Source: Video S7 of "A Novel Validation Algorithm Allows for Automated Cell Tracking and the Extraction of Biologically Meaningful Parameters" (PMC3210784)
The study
The authors write software that detects unstained cells in time-lapse images, follows them from frame to frame, and checks its own tracks for errors. They test it on cultures of adult stem cells from the exocrine pancreas of the rat, and on human skin fibroblasts.

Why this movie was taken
It is position 3 of 10 manually selected positions in one culture dish (data set C, passage 31), filmed to test how reproducible the method is. Cells are untreated and grow on plastic in medium with 10% serum at 37°C and 5% CO2. There is no label or fluorescent marker: the image is a single grey-scale transmitted-light view through a 4x phase-contrast objective; the exact contrast mode for this data set is not stated. Cells appear bright on a grey background. Filming lasted about three days; the frame interval is not stated for this set (10 or 15 min in the others). 428 frames; no clock or scale bar.

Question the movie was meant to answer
How do the number, area and coverage of the cells at this position behave over time, and how does it compare with other positions in the dish?

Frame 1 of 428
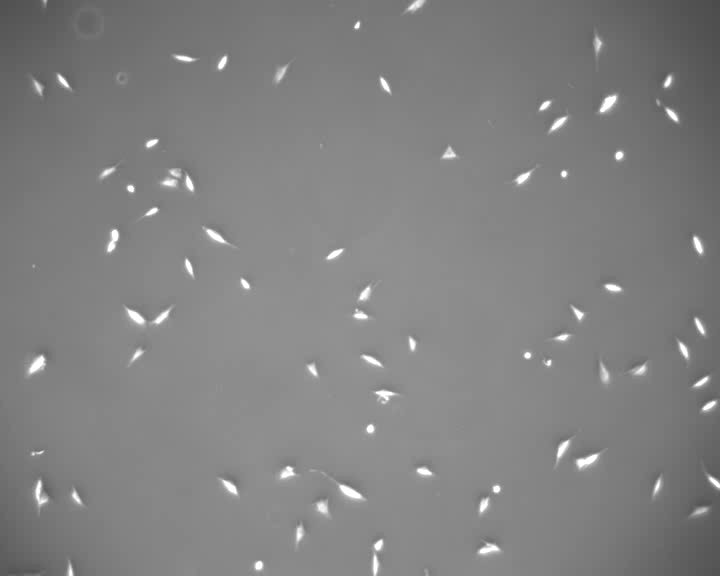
This is a sparse culture of adherent, mesenchymal-looking cells. They are rat pancreatic stem cells, as the other positions of this dish are labelled, and passage 31 makes them a long-propagated line. Such cells normally grip serum-coated plastic through integrin adhesions, push out actin-driven protrusions at the front and pull in the rear by actomyosin contraction. Serum growth factors keep them cycling; at mitosis they typically round up, divide and respread. Number therefore reflects division against death, plus migration across the edges of the field, while coverage depends on both number and how far each cell spreads. The movie follows these quantities without any treatment, to see whether this position behaves like others in the dish.

At the start, roughly 75 cells leave most of the plastic bare, so crowding can hardly limit them yet. Most have already attached and polarized into short spindles pointing in many directions, with no shared alignment; a few are triangular, and one trails a long, thin process, probably a tail still stuck to the substrate. Several compact, round cells could be entering mitosis, poorly attached or dying, and a touching pair of compact cells may be recent daughters. A single frame cannot decide between these.

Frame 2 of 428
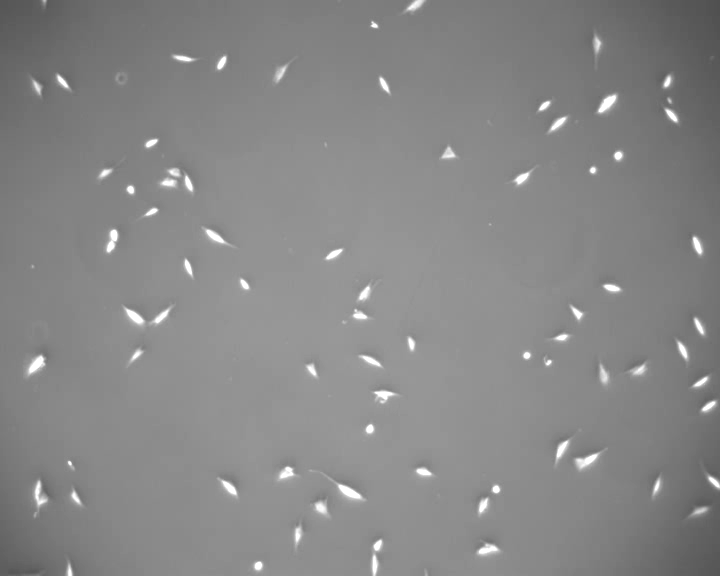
The attached cells hardly change over this single interval: spindles keep their positions and outlines, the long tail is still extended, and the touching pair stays together. Their adhesions therefore hold, and crawling and reshaping are slow compared with one frame. No cell visibly divides.

What moves is the unattached material. One small round cell among the spindles shifts by several of its own diameters while staying round, with no protrusion or tail, and a few small bodies elsewhere appear to shift roughly the same way. Passive drift in the medium, probably from convection or stage movement, explains this better than crawling. This cell is thus more likely floating, and either dead or never attached, than a mitotic cell, which usually keeps some hold on the plastic through retraction fibres. The other round cells stay in place, so they are probably at least weakly attached and could still be mitotic or dying. Floaters like this can alter the count without any birth, death or active migration.

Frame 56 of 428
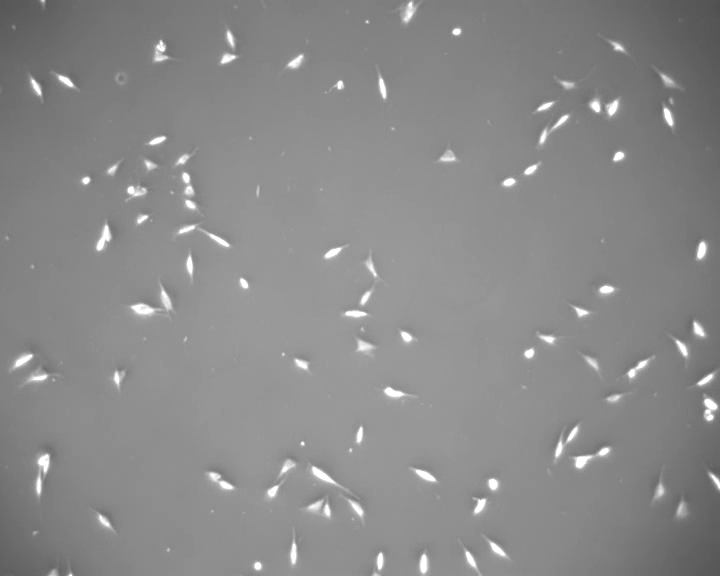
The population is growing by division: roughly 100 cells now occupy the field, up from about 75, over about 9 hours if three days of filming are spread evenly. At the left edge, a large bright cell contracts, splits in two, and its daughters respread as spindles within a few hours. A nearby spindle shortens and divides end to end, its daughters staying joined by a thin strand, perhaps a cytokinetic bridge or trailing processes. The long-tailed cell also shortens and yields two daughters along its former axis; another large cell at upper right splits too. Shortening fits mitotic loss of adhesion, and respreading fits its recovery.

Several round cells, including one in the left cluster, stay round and in place throughout. That is far too long for a normal mitosis, so the earlier mitotic possibility now looks unlikely for them; they are probably dead or poorly attached. Most spindles crawl only modestly and remain unaligned on mostly bare plastic, so crowding still seems unlikely to restrain division.

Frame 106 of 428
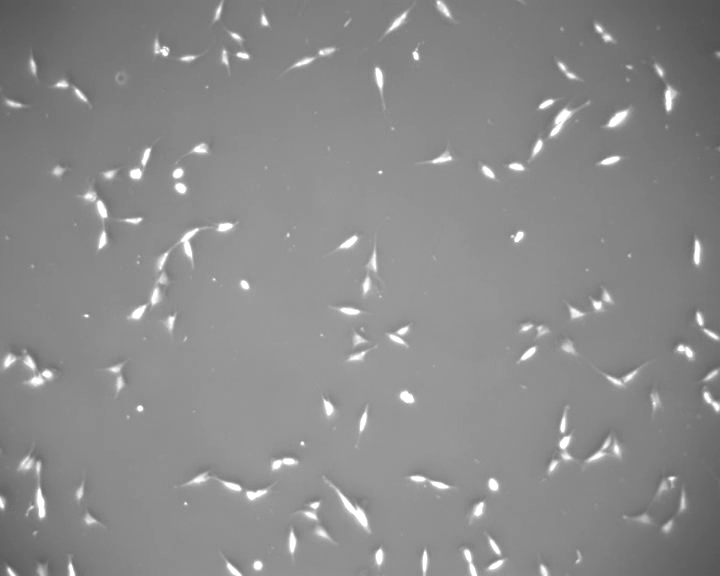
The culture is still expanding mainly through asynchronous division. About 140 to 150 cells and cell-like bodies are now present, up from about 100. If that rate were all division, doubling would take about 16 to 18 hours, assuming filming was evenly spread over three days.

In the central group, two spread cells each contract, become bright and give two respreading daughters; isolated spindles near the left edge and bottom centre do the same. This is the morphology expected when adhesions disassemble for mitosis and re-form afterward.

Daughters mostly settle close by, so division outpaces dispersal and growth is patchy. In the left group, divisions and end-to-end contacts build a curved chain, while large areas of plastic stay bare. Two compact cells above that chain probably come from two neighbouring divisions about 12 hours earlier rather than from one mother: one has stayed compact since then, while the other has just rounded from a spread shape and is probably entering mitosis. Several stationary round bodies still neither divide nor spread, consistent with dead or poorly attached cells.

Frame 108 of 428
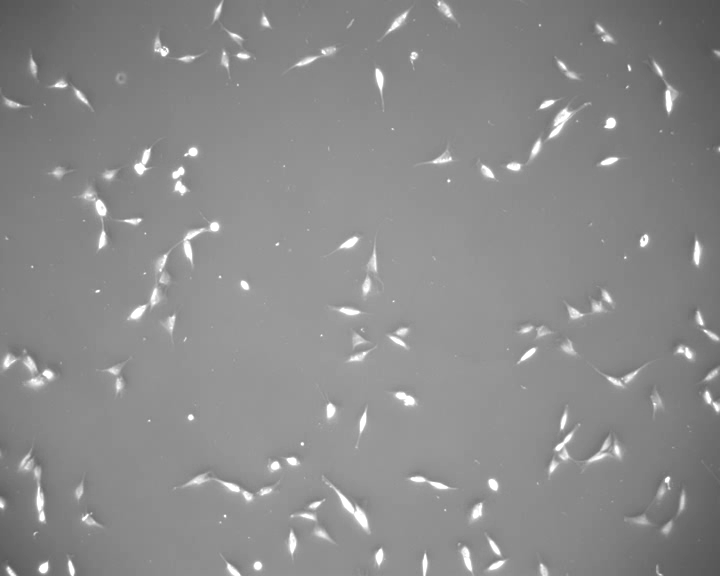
Several cells are moving through mitosis within about 20 minutes, if filming was evenly spread. The large spindle at upper right draws in its ends and becomes a compact ball in two frames. The cell at the free end of the left chain and a spread cell above that chain do the same. This speed fits mitotic entry, when adhesions are typically dismantled and cortical actomyosin tension rises. The chain-end cell keeps a thin thread beyond its body, probably a retraction fibre that could guide respreading.

At lower centre, a compact cell elongates and pinches into two lobes, consistent with cytokinesis. Both compact cells above the left chain also turn lobed, so both may be dividing, although blebbing during death could look similar.

Meanwhile, a bright body in the open area right of centre and a smaller one at lower left both travel rightward while attached neighbours hardly move. Such transport supports passive drift of unattached, possibly dead cells.

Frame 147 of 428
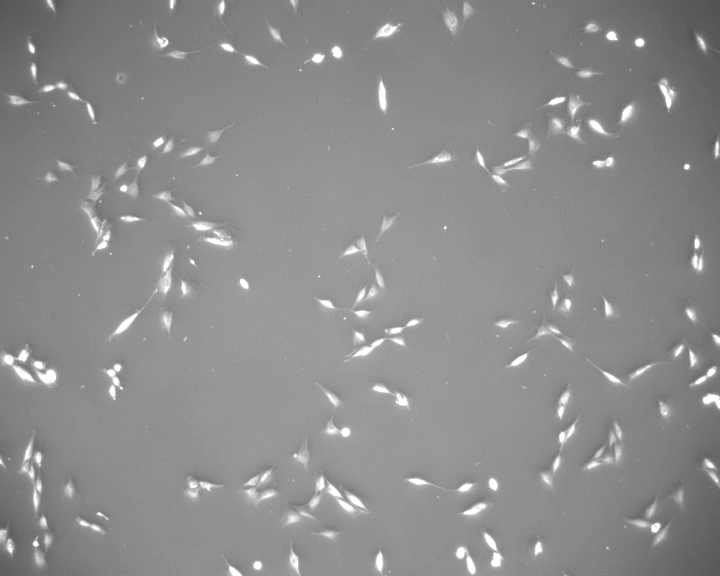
A wave of completed divisions enlarges the population to roughly 190 to 210 cells and cell-like bodies, with closely packed daughters making the count approximate. Both lobed cells above the left chain give respreading cells, which favours mitosis over blebbing death, including for the one that had long looked compact. In the central group, an isolated spindle rounds, pinches and yields two spread daughters within about 4 hours, if filming was even. A spindle below it divides along its axis, its daughters still linked by a thread. The isolated spindle near the top, above the central group, also draws in its tail, rounds and divides, and its daughters stay end to end.

The adjacent pair below the left chain becomes four compact bodies near the end. These two are sisters, born from one spindle about 12 hours earlier, and they divide within about half an hour of each other, as expected if sisters inherit similar cell-cycle timing.

The chain itself splits. One cell draws in its tail, leaving beaded remnants, probably shed membrane, while the lowest cell lengthens outward on a thin trailing process. The solitary oval body nearby neither moves nor divides. Dispersal remains local, so bare plastic persists beside increasingly crowded groups.

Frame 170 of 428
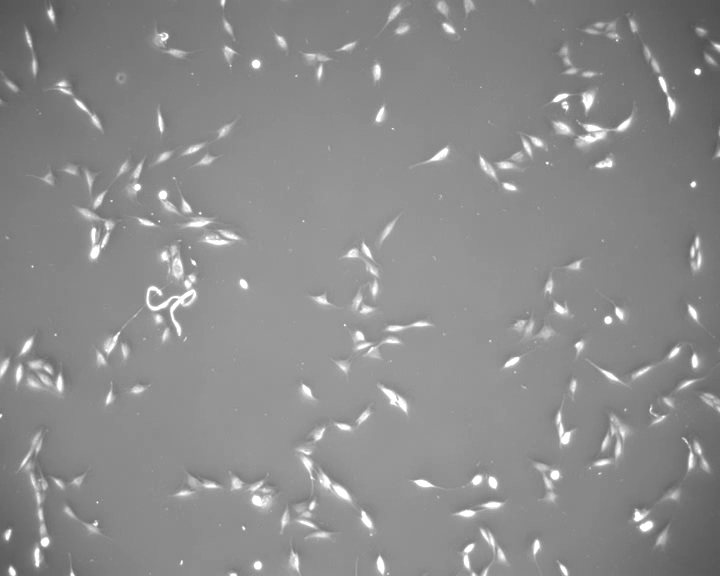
Cells are leaving mitosis and re-adhering over about 4 hours, if filming was even. The compact, bright left-edge cluster spreads into a flatter patch of contacting cells, and two round cells near the top give way to several tapered ones. The two sisters of the isolated upper spindle, born about 4 hours before this interval, first lie against each other and then slide apart along their shared axis, probably by crawling in opposite directions, with only a faint thread left between them. With perhaps 240 to 260 cells now, area per cell varies with mitotic rounding, so coverage need not track number exactly.

Local order is also growing. Cells at lower centre and upper right line up end to end in streams, probably through contact guidance and division along the spindle axis, while other groups stay disordered. The four-body cluster resolves into four attached cells: two crawl up to the end of the trailing long cell and two stay on the site. Both sisters therefore divided, and their daughters part within a few hours.

The looped strand over the left group crosses the field without moving the cells beneath it, so it is probably a drifting fibre and should not count toward coverage.

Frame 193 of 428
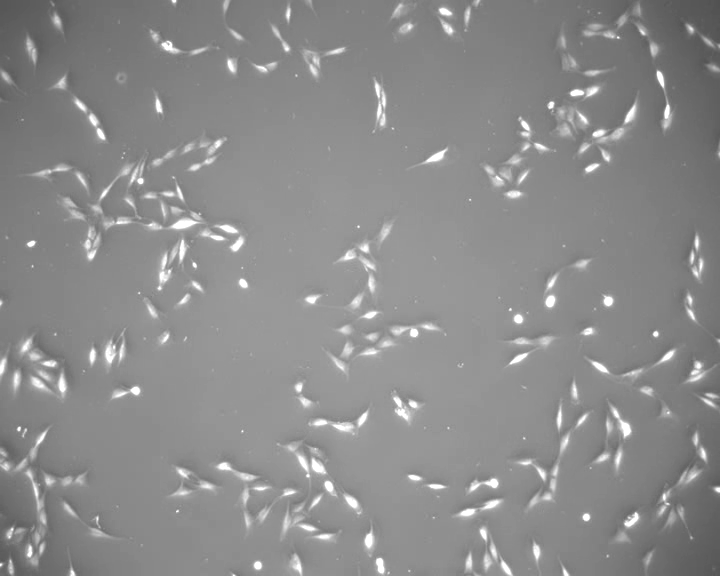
Division continues across the field, bringing the population to roughly 280 to 300 cells and cell-like bodies over about 4 hours, if filming was even. The short isolated spindle left of the lower-centre chain keeps its shape for most of the interval, then rounds, becomes lobed and yields two small daughters within about an hour, so division is fast compared with interphase crawling. The two separated upper sisters divide again about 10 hours after their birth. One rounds and, within 20 minutes, is drawn down to the other along a thin thread between them, probably a retraction fibre or residual contact; both then divide in close succession, leaving four slender cells side by side. The bright cluster at lower centre also respreads into tapered cells.

The lower-centre chain breaks where one cell contracts and brightens, probably because mitotic rounding weakens its hold on its neighbour. The left group consolidates into a contacting network as daughters respread. The large tailed spindle right of centre remains undivided, showing that cells differ in cycle timing or ability to divide.

A strand resembling the earlier one travels through the right side and vanishes without rearranging cells, supporting a drifting fibre.

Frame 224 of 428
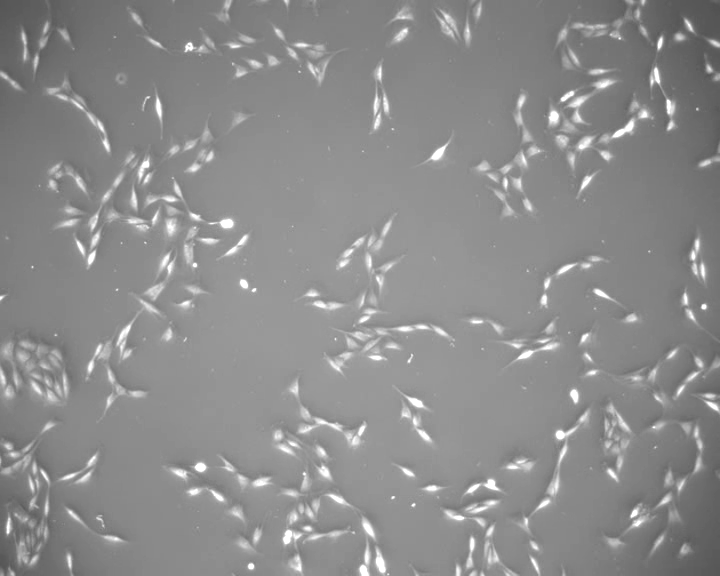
Division is filling in the existing groups rather than colonizing open plastic: roughly 380 to 400 cells and cell-like bodies are present after about 5 hours, if filming was even. Several neighbours in the upper central group round up in turn and respread as smaller, tapered cells; such local clustering fits shared ancestry, though lineage is unproven. Of the round bodies right of centre, at least two resolve within under an hour into paired or elongated attached cells, so these were mitotic rather than dead.

In the left-edge cluster, bright rounding cells give way to a flat, closely packed patch, with similar packing at lower left and lower right. Mutual adhesion, probably cadherin-based, and crowding by retained daughters could both hold these islands together. Elsewhere, a compact trio divides and spreads into a bridge linking the left group to cells below.

The large tailed spindle right of centre remains undivided, and growth stays patchy, so any crowding is local.

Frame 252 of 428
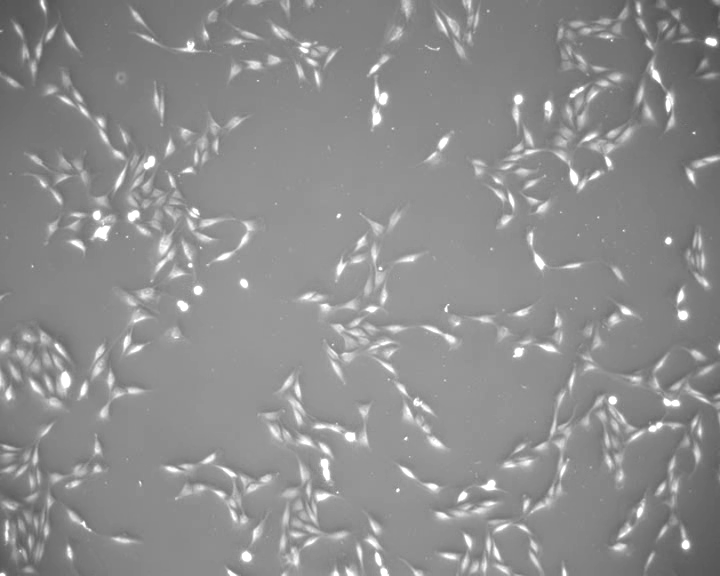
The population keeps expanding by division, to roughly 450 to 480 cells and cell-like bodies over nearly 5 hours, if filming was even. At the right edge, a bundle of four spindles contracts and divides within about an hour and a half, then respreads as eight slender cells side by side. These four arose together about 15 hours earlier from one compact body that stood alone on bare plastic, so here close relatives clearly keep similar division times.

The large tailed spindle right of centre finally rounds and yields two attached daughters, about 41 hours after filming began. It was therefore slow-cycling rather than unable to divide.

Daughters and elongating cells also bridge groups: the upper-left chain now joins the left group, and streams at lower right connect. A cell in the packed left-edge patch brightens and contracts, probably entering mitosis, so crowding may not yet stop division there. Isolated round bodies on open plastic near the right edge shift without spreading, consistent with drift; they could be dead cells or mitotic cells that detached.

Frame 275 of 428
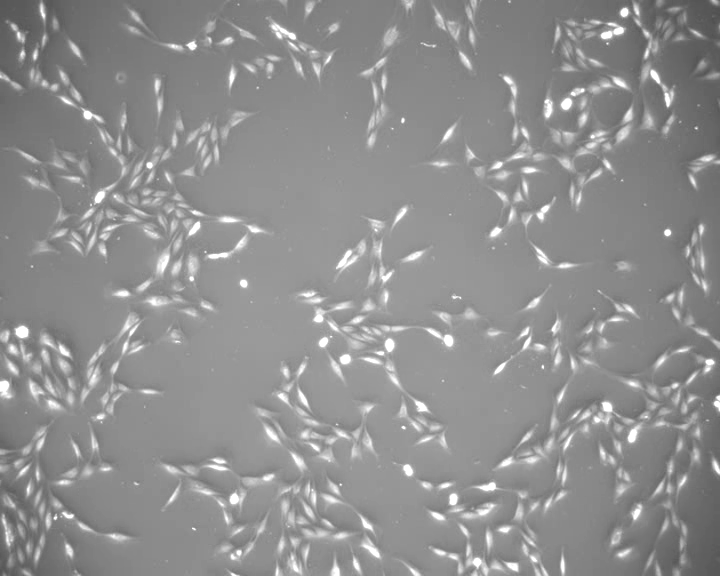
Most of the cells in mitosis at the start complete it and respread, bringing the population to roughly 550 to 580 cells and cell-like bodies over about 4 hours, if filming was even. In the left group, scattered bright cells flatten within about two hours, and a row that rounds together at its upper arm respreads as parallel spindles. Below it, rounded cells in the bridge become long, aligned cells. The group then looks quieter, with few new roundings: probably many of its cells, if related, are in interphase together.

The central group follows later, with about five cells newly compact and bright at the end, probably entering mitosis. Cells also round repeatedly in the packed left-edge patch, so contact has not arrested growth there.

The isolated round body right of the left group never spreads, and one near the right edge only jitters; both are probably dead or weakly attached. Broad bare areas persist, so coverage still rises mainly by infilling.

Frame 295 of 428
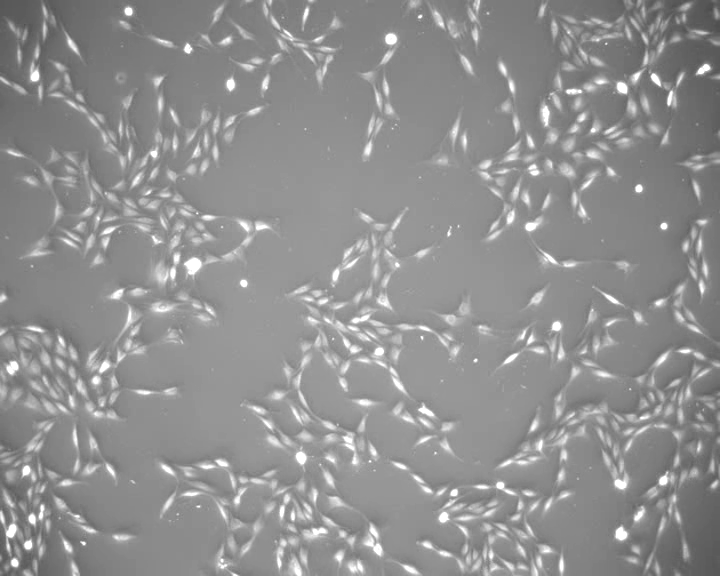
The central group's five rounded cells prove mitotic: all lose their compact form within about half an hour, if filming was even, and tapered cells occupy the area. Rounding then appears in that group's upper arm and later at its left end, so division there comes in local bouts rather than all at once. The bottom-centre group bursts more tightly: about ten cells are round together late in the interval, and most have flattened about half an hour later. Shared ancestry could explain this, though local conditions might also align their cycles.

The packed left-edge patch divides steadily, with different cells rounding at each moment, so crowding still has not stopped its cycle. Two large flat cells, one below the left group and one atop the upper-centre chain, contract into big balls, probably entering mitosis after a longer growth phase.

Roughly 660 to 700 cells and cell-like bodies are now present. A round body newly appearing on bare plastic toward the right edge probably drifted in, so it is not evidence of a birth.

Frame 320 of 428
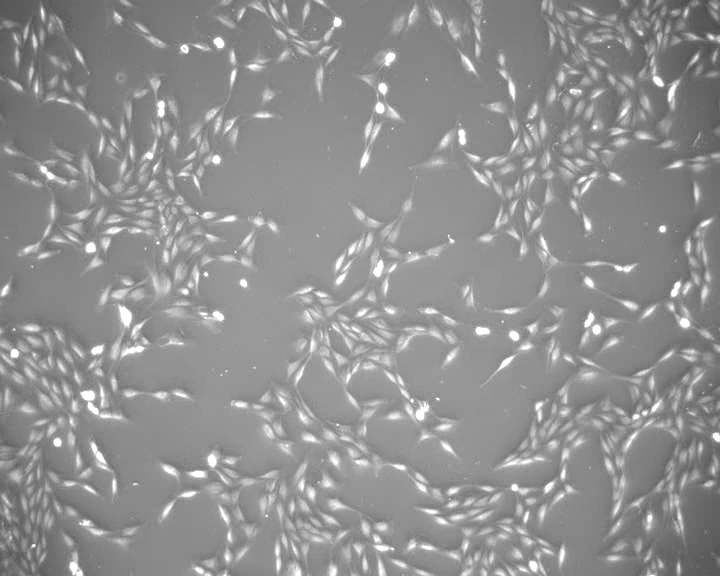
The upper-right group goes through another tight bout of division: within about 40 minutes (if filming was even) roughly eight cells stand out as balls or paired lobes, and most have flattened again by 40 minutes later. Only scattered cells round there afterward, and the group ends as a denser sheet of tapered cells, probably mostly in interphase. The focus then shifts to the sparse spindles right of centre, where several cells are round or paired at the end, probably in mitosis or just divided.

The two large balls prove to be mitotic. Each becomes two-lobed within about an hour, and the upper one gives one daughter that stays broad and flat and one that spreads as a spindle, so these large cells still divide. The lower-left cells also respread into aligned, packed spindles. In the left-edge patch, interior roundings become sparse while its right margin stays active; this could be early crowding or just a lull.

The round body that appeared on bare plastic soon leaves its place, consistent with drift, while its neighbour stays. Roughly 780 to 830 cells and cell-like bodies now occupy the field.

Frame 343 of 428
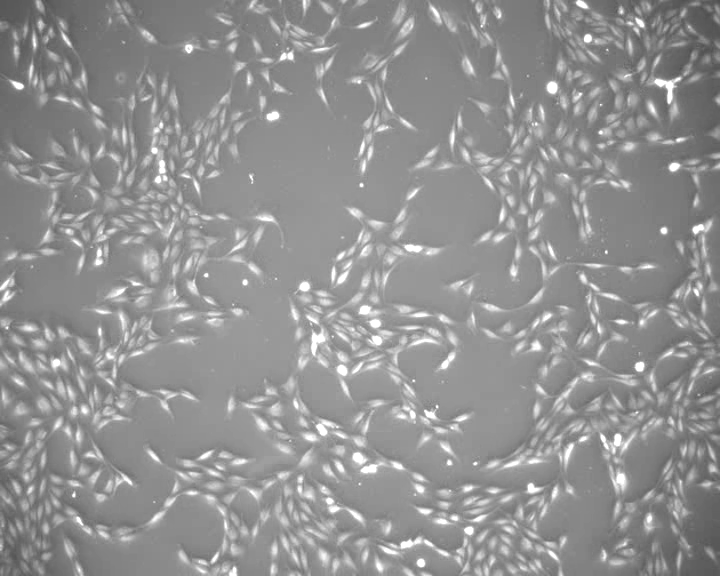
Division keeps moving from group to group, bringing the population to roughly 950 to 1,000 cells and cell-like bodies over nearly 4 hours, if filming was even. The round cells among the sparse spindles right of centre flatten within about 40 minutes, as expected on leaving mitosis. Beside them, the two daughters of the once undivided tailed spindle round within about 10 minutes of each other and divide, leaving a small cluster of tapered cells. They took about 13 hours where their mother went at least 41, so slow cycling was not inherited, yet the sisters stayed in step.

Rounding next concentrates in the central group, where several cells become compact mostly in the last 40 minutes, probably entering mitosis. Its previous bout was about 11 hours ago. Other cells followed through a full cycle took 10 to 15 hours, so these could be daughters of that bout.

The packed left-edge patch grows quieter, with few rounded cells remaining; crowding or shared interphase could explain this. One round body atop the bottom-right group stays compact throughout, shifting slightly among its neighbours, so it is probably dead or arrested. Other round bodies appear briefly on bare plastic, consistent with drift.

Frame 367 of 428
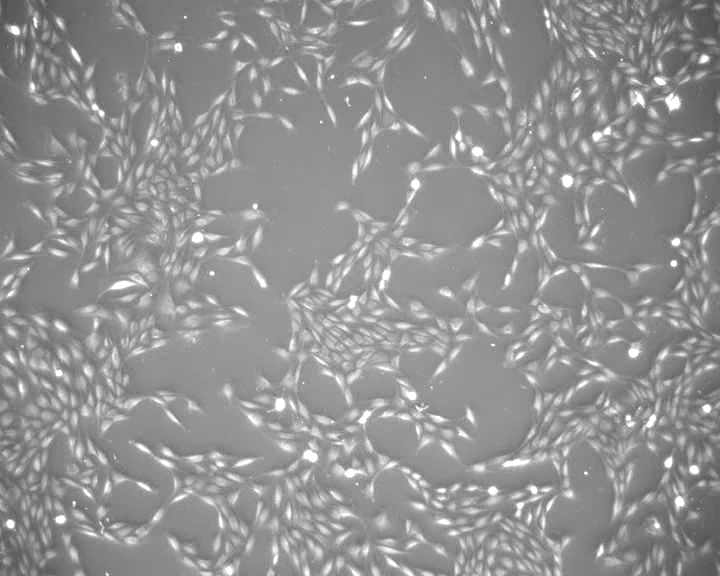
Division keeps refilling the same groups, bringing the population to roughly 1,120 to 1,170 cells and cell-like bodies over about 4 hours, if filming was even. In the central group, most rounded cells flatten within about an hour and a half, leaving a tight sheet of aligned, tapered cells. This fits a completed mitotic bout, with crowded daughters probably aligning by contact. The row of round cells in the left group also respreads.

The left-edge patch resumes rounding, with several compact cells midway and fewer later. Its earlier quiet now looks more like a lull than arrest by crowding. Late in the interval, large rounded cells at the lower-right junction give way to smaller bright bodies, probably dividing.

Cells at the central group's upper arm now link to the upper-right group, enclosing bare plastic. One rounds on this bridge without visibly breaking it, probably because thin processes stay attached.

The oval body right of the left group, inert since the start, shifts onto the tip of a neighbouring spindle and can no longer be told apart from it; it may have stuck there or been taken up. A smaller round body beside it stays inert. A round body still sits atop the lower-right group, but dividing neighbours make its identity uncertain.

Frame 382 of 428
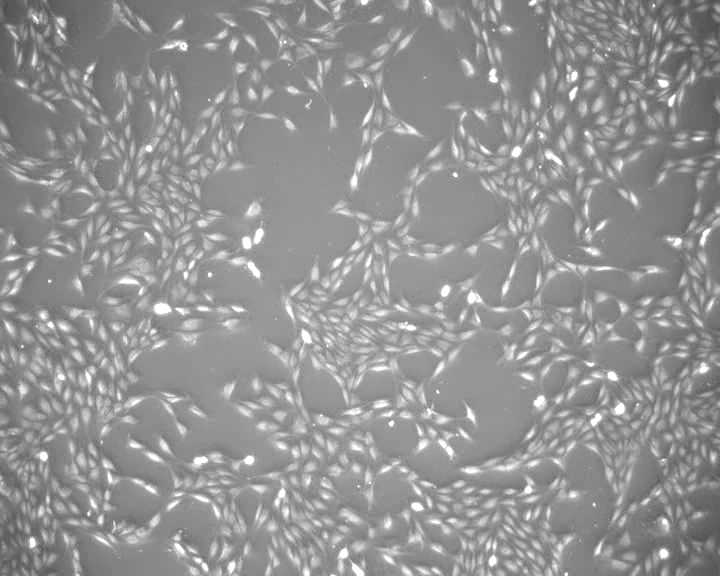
Division continues in short local bouts, bringing the population to roughly 1,210 to 1,260 cells and cell-like bodies over about 2.5 hours, if filming was even. The central group is not synchronized as a whole: a fresh cluster rounds inside its dense sheet and mostly flattens within about half an hour to 50 minutes, so the sheet was not all in interphase. The left end of the lower-centre group shows a similarly brief bout.

In the packed left-edge patch, one cell stays round for at least 20 minutes, becomes lobed and then gives way to small bodies, probably respreading daughters. Close packing therefore still permits division there. The round cell on the central bridge also becomes lobed and flattens while the bridge holds, supporting mitosis with some attachments retained.

Late on, cells round at the free right tip of the left group, and a large one contracts at its lower border. Broad bare areas remain, so infilling still outpaces migration into open plastic.

